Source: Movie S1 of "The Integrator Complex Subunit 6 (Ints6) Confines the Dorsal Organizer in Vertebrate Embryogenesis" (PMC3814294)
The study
The authors screened for maternal-effect mutations, in which the mother's genotype affects her embryos, and isolated a recessive mutation, p18ahub, in the gene for Integrator Complex Subunit 6 (ints6). They test what maternally supplied Ints6 does in early zebrafish development. "Mutant embryos" here means embryos from p18ahub mutant mothers.

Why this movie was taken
To follow the same living embryos through early development, including epiboly, the process by which blastoderm cells move over and encompass the yolk cell. One field holds eight embryos in low-melt agarose: three wild-type and five p18ahub mutant. The frames carry no labels, and the paper does not say which embryo is which. Images come from a dissecting microscope; no fluorescent marker or stain is described. Imaging was at room temperature under constant illumination, one frame every 5 minutes, from blastula to mid-somitogenesis stages (about 20 h if all 248 frames keep that interval). No clock or scale bar is visible.

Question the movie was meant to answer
How does each embryo develop over this period, and do wild-type and mutant embryos differ in epiboly, timing or survival?

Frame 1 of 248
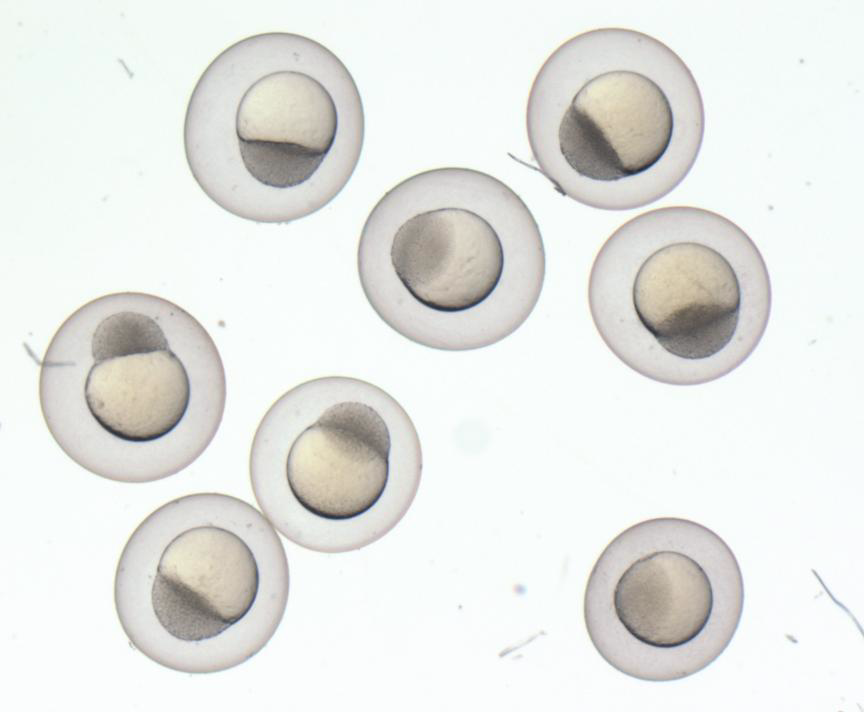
Each of these eight zebrafish embryos is a blastula: a cap of dividing cells, the blastoderm, sits at the animal pole of one large yolk cell, inside a clear, fluid-filled chorion. In zebrafish, the egg's maternal RNAs and proteins run the early cleavages until the embryo's own genome takes over at about the thousand-cell stage. Epiboly follows. The yolk domes up into the blastoderm, deep cells intercalate and thin the cap, and the yolk syncytial layer, through its actomyosin and microtubules, helps draw the covering epithelium toward the vegetal pole. The experiment removes normal maternal Ints6, a subunit of the Integrator complex, known from other work to process small nuclear RNAs and regulate transcription, and asks whether embryos can still do this.

No embryo has visibly begun epiboly. The cell-dense, light-scattering caps cover only the animal part of the yolk, and where seen in profile they meet it at a fairly flat boundary, without a dome. The cells are already too small to count, which fits a mid-to-late blastula. One cap stands tall above a notched margin while others look lower, perhaps through slight differences in age or viewing angle. All eight look intact, so genotype cannot be read from form yet.

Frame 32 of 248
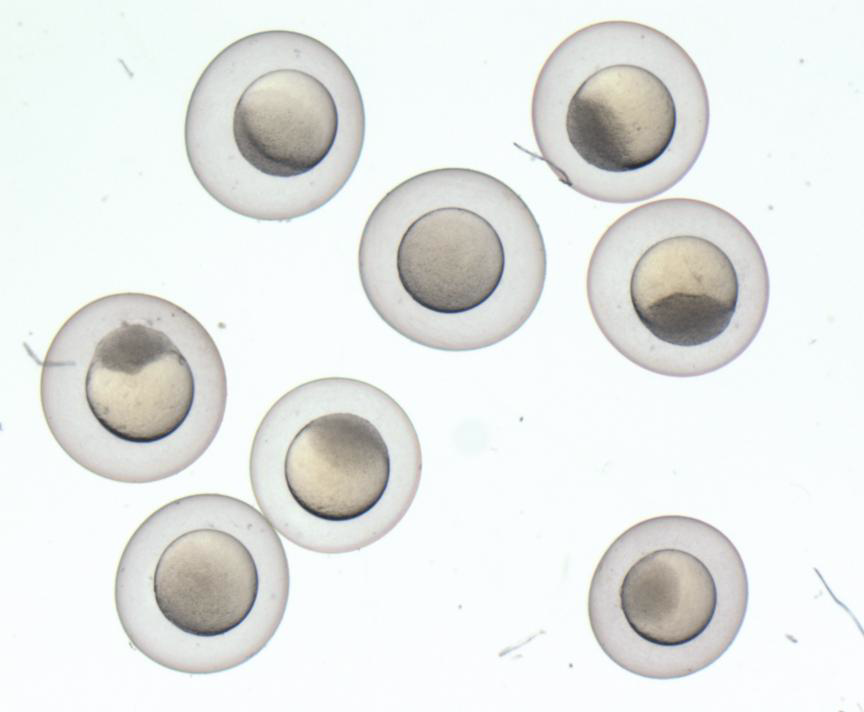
Over about 2.6 h the blastoderms have rounded down onto their yolks, and the embryos have begun to diverge. In three, the cap loses its dense profile and sharp flat edge: one thins to a pale crescent, while two now look evenly covered by a fine cell layer. This fits early epiboly, with the yolk doming and deep cells intercalating outward, although in those two the cap also rolls to face the viewer, which exaggerates the cover. A fourth has also flattened into the sphere, but its margin is diffuse.

The others lag. Two adjacent embryos keep thick, dark caps with uneven margins, and the most isolated embryo keeps a compact dense patch, so their cells are probably spreading poorly. The embryo that began with the tall cap does settle onto its yolk, its cap becoming about a tenth lower and a tenth broader, but it keeps its dense mass. Its inner boundary turns irregular and loose material collects above its ragged animal pole, suggesting that some cells are detaching or dying while the rest fail to thin. The split hints at a maternal Ints6 effect, and the three thinning embryos may be the wild types, but identity remains a guess.

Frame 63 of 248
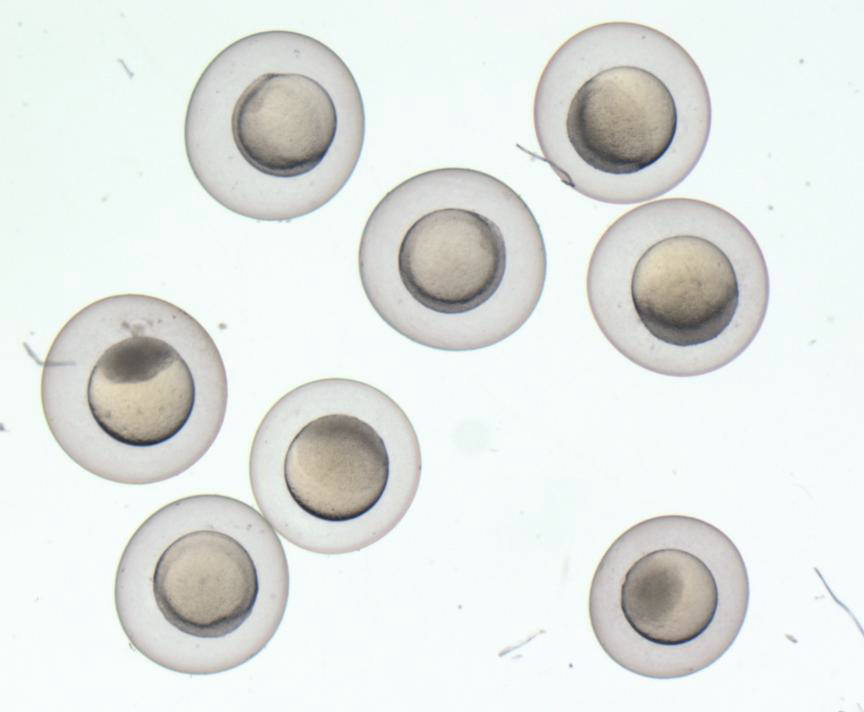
Over the next 2.6 h the three leading embryos probably move from epiboly into gastrulation. One first shows a margin inside its outline, and the two whose cells had seemed to cover them evenly then follow, the second in the last third of the interval. Each now has a thickened rim around a paler centre, locally indented or uneven. This fits a germ ring, where internalizing mesendoderm doubles the margin, and perhaps a forming shield, though viewing angle obscures axis and stage.

The two adjacent embryos with thick caps do spread, so their earlier state now looks more like delay than failure. Their dense caps thin, the sharp yolk boundary dissolves, and cells shade farther over the yolk, as in late doming and early epiboly. The fourth embryo also spreads, without a clear ring. The isolated embryo's patch barely expands and grows denser. The once-tall cap flattens into a darker lens without widening, and loose material gathers outside it, so its cells are probably packing together, failing to spread and being lost.

Three ahead and five behind matches the genotype count, suggesting slowed epiboly of variable severity without maternal Ints6.

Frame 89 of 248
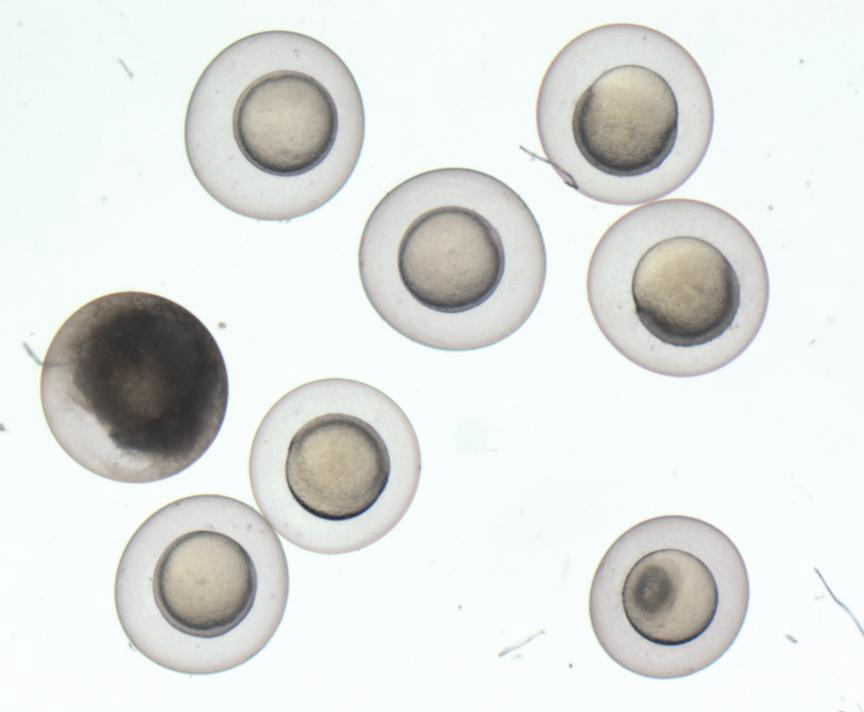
The most severely affected embryo dies in this interval. Its dense blastoderm fades and almost disappears within about an hour as the surrounding fluid clouds, so its cells are probably detaching or lysing, though rotation may hide some. The yolk cell then ruptures: opaque material breaks out around a pale centre and within about an hour fills most of the chorion, probably as yolk proteins precipitate in the fluid. In other epiboly-defective embryos, yolk lysis often follows failed spreading, perhaps because marginal actomyosin tension strains an uncovered yolk membrane; here cell loss comes first.

The three leaders smooth their indented rims into more even bands, consistent with continuing epiboly and gastrulation. The fourth embryo now has a rim like theirs, and the two adjacent embryos gain sharper, thickened margins, so these three are probably reaching germ-ring organization late. The isolated embryo's patch contracts into a denser clump with a paler centre, suggesting that its blastoderm is collapsing too. Delay and death thus remain distinct outcomes among the presumed mutants.

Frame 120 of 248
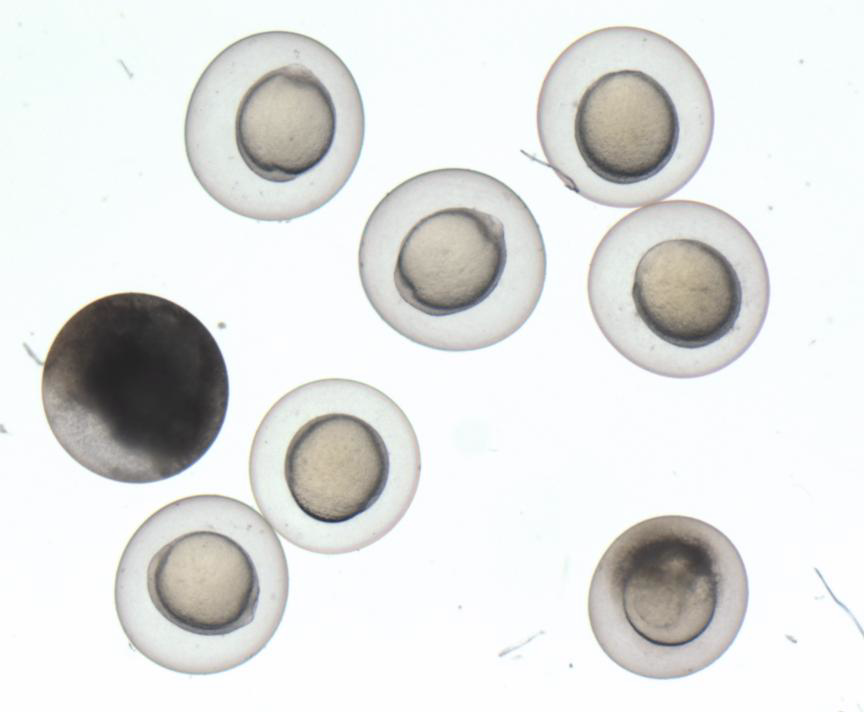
The three leading embryos finish gastrulation and lay out a body axis. One leads: by about the middle of the interval a single local thickening rises on its yolk, and about half an hour later a second appears at the opposite end. The first is probably the tail bud, formed where the blastoderm margin gathers as epiboly closes, and the second the head. By the end, all three have thickened tissue at two opposite ends of the yolk, which fits bud to early somite stages. Convergence and extension probably drive this by packing cells toward the dorsal midline.

The three delayed embryos keep progressing: the adjacent pair lose their marginal notches as cells close over the last bare side of the yolk, and two of the three become slightly oval, as in late epiboly. None yet shows a clear head or tail bud, so they remain behind.

The isolated embryo repeats the earlier death. Its clump holds for almost an hour, then shrinks and disperses within another hour while the fluid clouds; only afterward does the yolk burst from one side. Cell loss before yolk rupture in two embryos suggests that blastoderm failure is the primary event. If both are mutants, their mothers share one genotype with those of the delayed embryos, so severity must vary for other reasons.

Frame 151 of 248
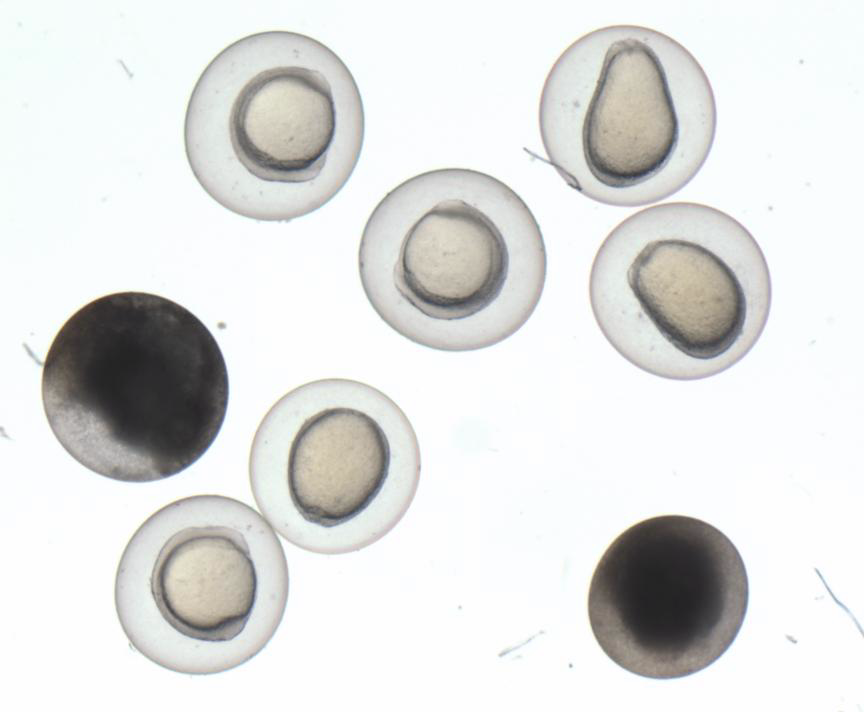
The three delayed embryos now depart in shape, not only in timing. Their yolk cells lengthen: one of the adjacent pair goes from oval to pear-shaped, reaching about 1.6 times as long as wide, its neighbour becomes a blunt egg at 1.4, and the fourth follows late and mildly. In each, the end that narrows is the side where yolk was last left bare, so the embryo stretches along its animal–vegetal axis and tapers at the vegetal pole. None of the leaders passed through such a pear shape, so my earlier reading of the ovals as ordinary late epiboly looks incomplete.

One possibility is a contractile margin drawing too tightly around the vegetal yolk, although cells already appear to reach all round the yolk in profile before most of the lengthening. Another is abnormal dorsoventral patterning: zebrafish lacking Smad4a, and so BMP signalling, complete epiboly normally yet are abnormally elongated by the end of gastrulation [PMC8569018], and in dorsalized embryos expanded paraxial tissue is thought to girdle the yolk. Without markers, these cannot be separated.

The leaders, probably the wild types, keep rounder yolks while a thickened axis wraps around them between enlarging head and tail-bud tissue, as expected in early somitogenesis; individual somites are not resolved.

In the second dying embryo, opacity sweeps across the remaining yolk within about 75 minutes and then stays put, consistent with completed lysis.

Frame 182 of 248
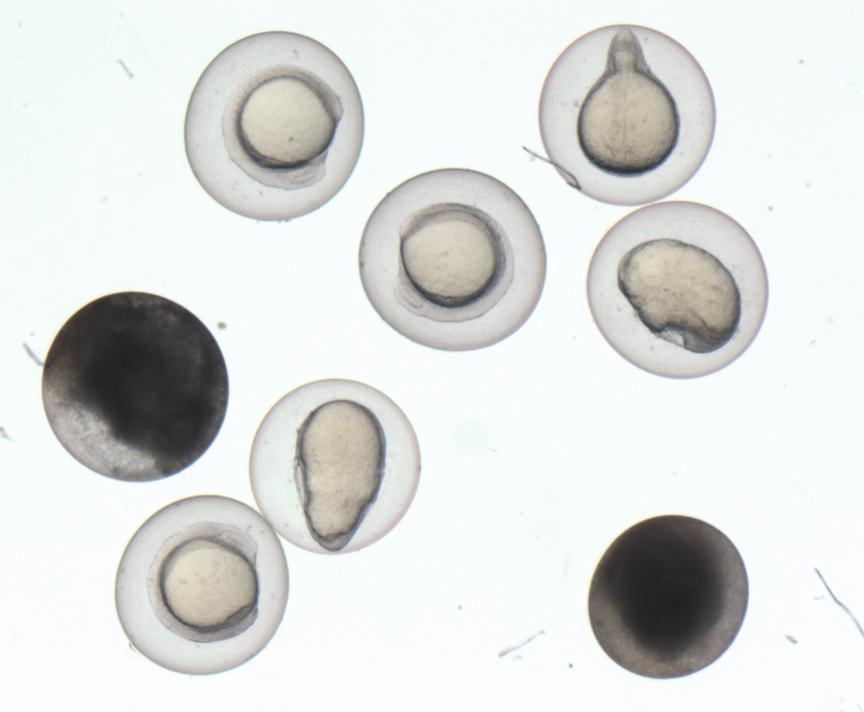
The three surviving presumed mutants now appear to be squeezed by their own tissue. In the most advanced, the narrow end of the pear draws in over about 1.3 h to a neck topped by a dense, beaded knob, while the yolk withdraws into a round body crossed by a faint midline streak, probably axial tissue. The fourth embryo, whose elongation I called mild, catches up, tapering to a blunt tip with a transverse band across its yolk. The remaining one tapers, then buckles into a bean shape with a ragged pocket on one flank, perhaps where tissue has folded or begun to tear.

A midline alongside a constricting girdle favours dorsalization over an unfinished epiboly margin. In other dorsalized zebrafish mutants, expanded somitic mesoderm rings the yolk and often bursts it. Without markers, this remains inference.

The leaders keep round yolks while head and tail tissue enlarge, consistent with continuing somitogenesis. The two lysed embryos do not change.

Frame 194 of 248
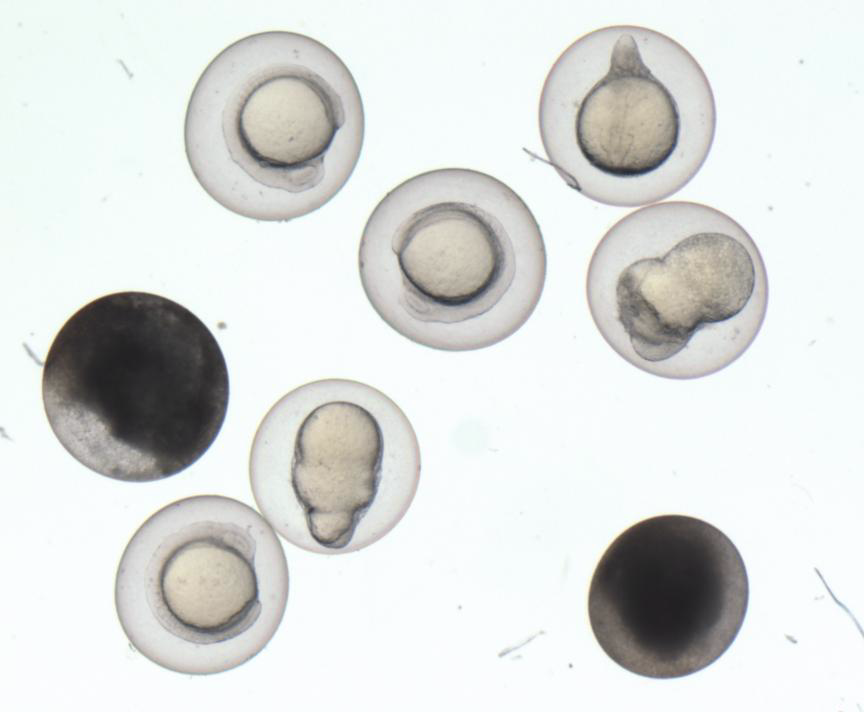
Squeezed yolk now gives way in the bean-shaped embryo. It holds its form, rounding only slightly, for about half an hour; then within about 10 minutes a rounded, granular lobe bulges out and keeps swelling as the original body shrinks and its dense tissue crumples at the other end. This looks like herniation: yolk under pressure is forced through a weak spot in its covering. The fluid stays clear, unlike in the two earlier deaths, so the lobe is probably still membrane-bound. It emerges away from the ragged pocket, so that pocket was probably not where the covering would fail.

The fourth embryo is constricted more gradually: its transverse band deepens into a waist, and a second constriction pinches off a terminal bulb. The pear-shaped embryo survives, its knob smoothing into a cone above the persistent midline. Circumferential squeezing fits dorsalization, but abnormal cortical contractility could also produce it.

The leaders' head and tail tissue becomes more distinct around round yolks.

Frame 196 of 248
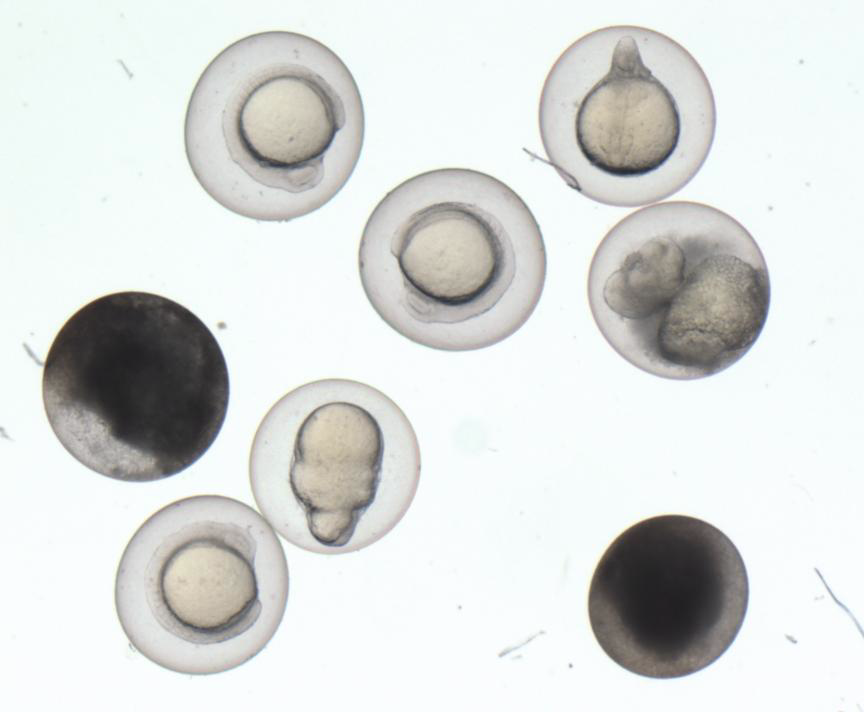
The herniated embryo now bursts, so any membrane around its yolk lobe held only briefly. Within the first 5 minutes the embryonic tissue draws together into a compact clump, joined to the yolk by a deep cleft, while the lobe's far edge turns ragged and a cloudy plume leaks beside it. Five minutes later the yolk mass has spread against the chorion, its surface is coarsely granular, and the fluid around it is murky. Yolk globules are probably spilling and swelling, with yolk proteins precipitating as they meet the fluid. With the yolk no longer filling it, the tissue probably recoils under its own tension.

The order differs from the first two deaths: here a cohesive body squeezes out yolk before the fluid clouds, whereas there the cells were lost first. That supports mechanical rupture as a second route to death among the presumed mutants.

The pear-shaped and waisted embryos stay intact, and the leaders barely change in 10 minutes.

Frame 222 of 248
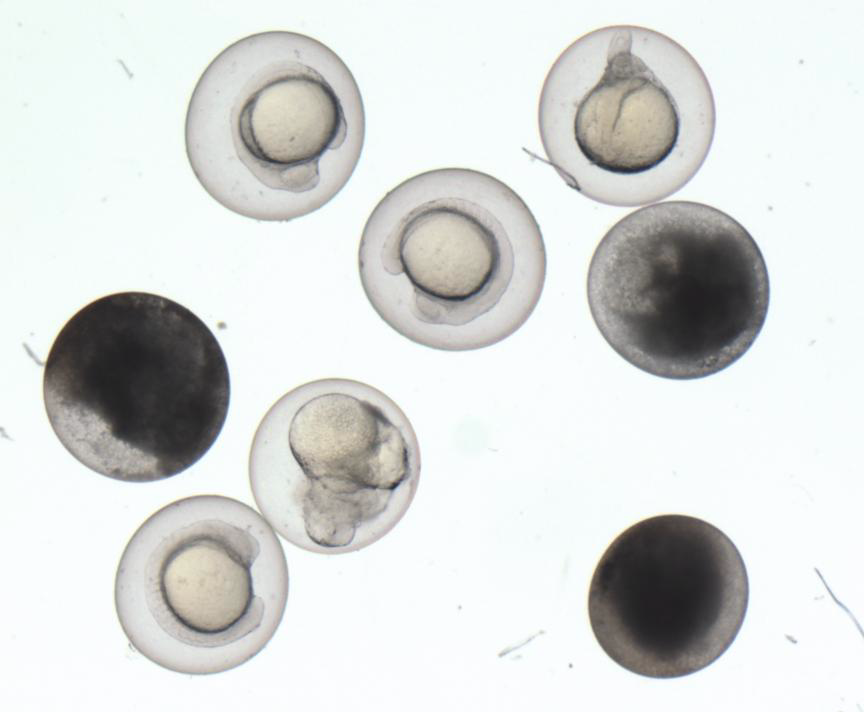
The waisted embryo now gives way after a long squeeze, making it the second presumed mutant to fail this way. For nearly two hours its waist tightens into a sharp crease, separating a rounded yolk globe from the narrower body. Within the last 25 minutes the globe turns granular, starting at its far apex, then a lobe bulges from one flank and the tissue at the narrow end crumples. The fluid is still mostly clear, so the yolk has probably herniated rather than fully dispersed. Slow tightening followed by abrupt failure fits tissue tension loading the yolk until its covering yields.

The burst neighbour goes mostly opaque within about 45 minutes, then hardly changes, as expected once yolk proteins have precipitated.

The pear-shaped embryo survives. Its faint midline streaks shift to one side, and a new oblique fold beside the cone's base joins one edge of them and deepens into a bent furrow, while dense tissue gathers at that base. The tissue over the yolk is probably folding as it is compressed or drawn toward the cone.

The leaders' heads and tail buds project farther from intact yolks, and faint repeated boundaries now cross the trunk in two of them, so somites are becoming visible and somitogenesis is proceeding.

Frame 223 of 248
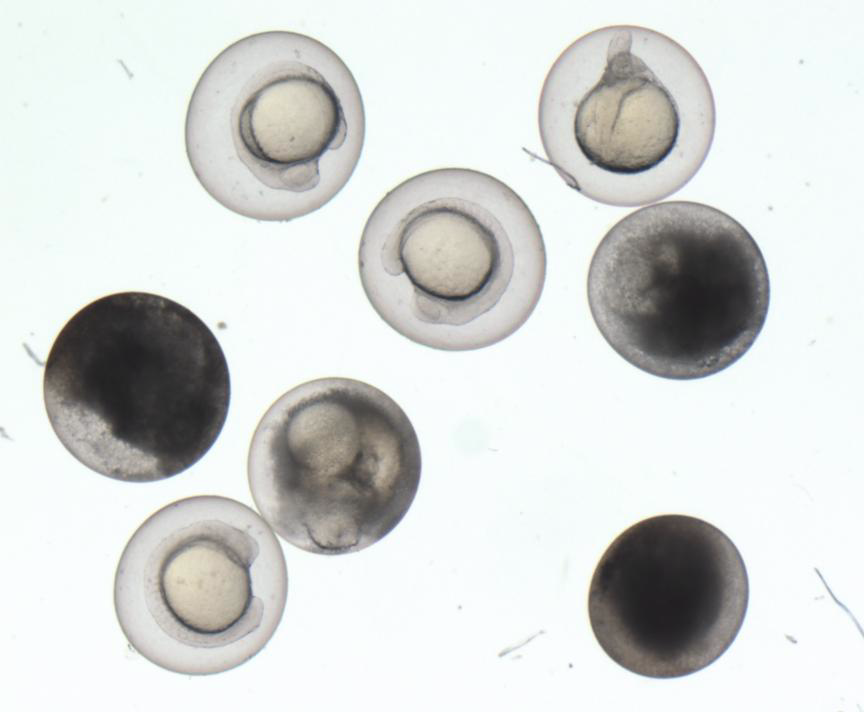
The waisted embryo's yolk now lyses, turning herniation into a fatal burst within a single 5-minute step. The side lobe loses its sharp border, and a dense cloud fills much of the previously clear chorionic fluid, wrapping the yolk globe, which now looks smaller. Yolk is probably pouring through the failed membrane, its proteins precipitating as they meet the fluid. The globe keeps a round outline and the terminal bulb a crisp edge, so the embryo is not yet wholly dispersed; the constriction may be holding some yolk back, though the cloud hides the breach.

As in the bean-shaped embryo, a cohesive body deforms and herniates before the fluid clouds. This repeat strengthens mechanical rupture as a second route to death, without showing what generates the squeeze. Four of the five presumed mutants have now lysed.

The pear-shaped embryo and the three leaders do not visibly change, which argues against a sudden disturbance across the whole dish.

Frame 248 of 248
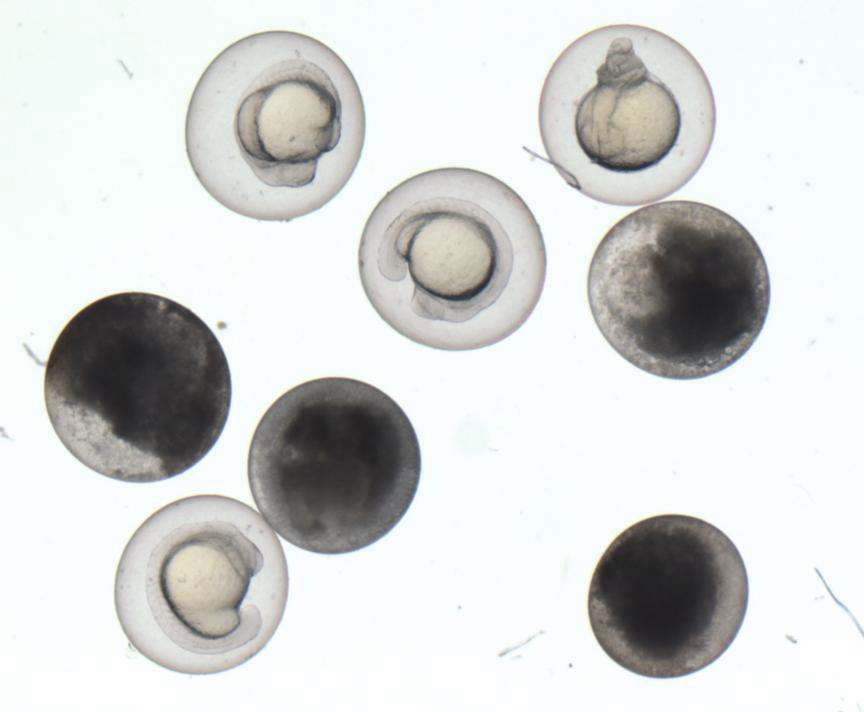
Yolk lysis finishes in the waisted embryo. Its pinched-off globe stays largely rounded for about 35 minutes, supporting the idea that the constriction held some yolk back, then collapses into a ragged remnant within about 10 minutes. Within an hour and a quarter nearly everything is opaque, and little changes afterward, as expected once yolk proteins have precipitated.

The pear-shaped embryo survives to the end, but its cone buckles into stacked folds and more furrows cross its intact yolk. Its axial tissue is probably still shortening or crowding with no room to extend.

The leaders reshape their yolks without rupture: in one, and more subtly in a second, the yolk indents near the tail in the last 40 to 50 minutes. This fits the start of the yolk extension, expected in mid-somitogenesis, as the posterior trunk narrows the yolk. In the third, the tail tip hooks away from the yolk surface, so its tail is lengthening free of the yolk.

Three well-formed embryos, four lysed and one misshapen match the three-to-five genotype split, suggesting that maternal Ints6 supports timely epiboly, blastoderm survival and body shaping. Whether dorsalization drives the squeeze needs markers.

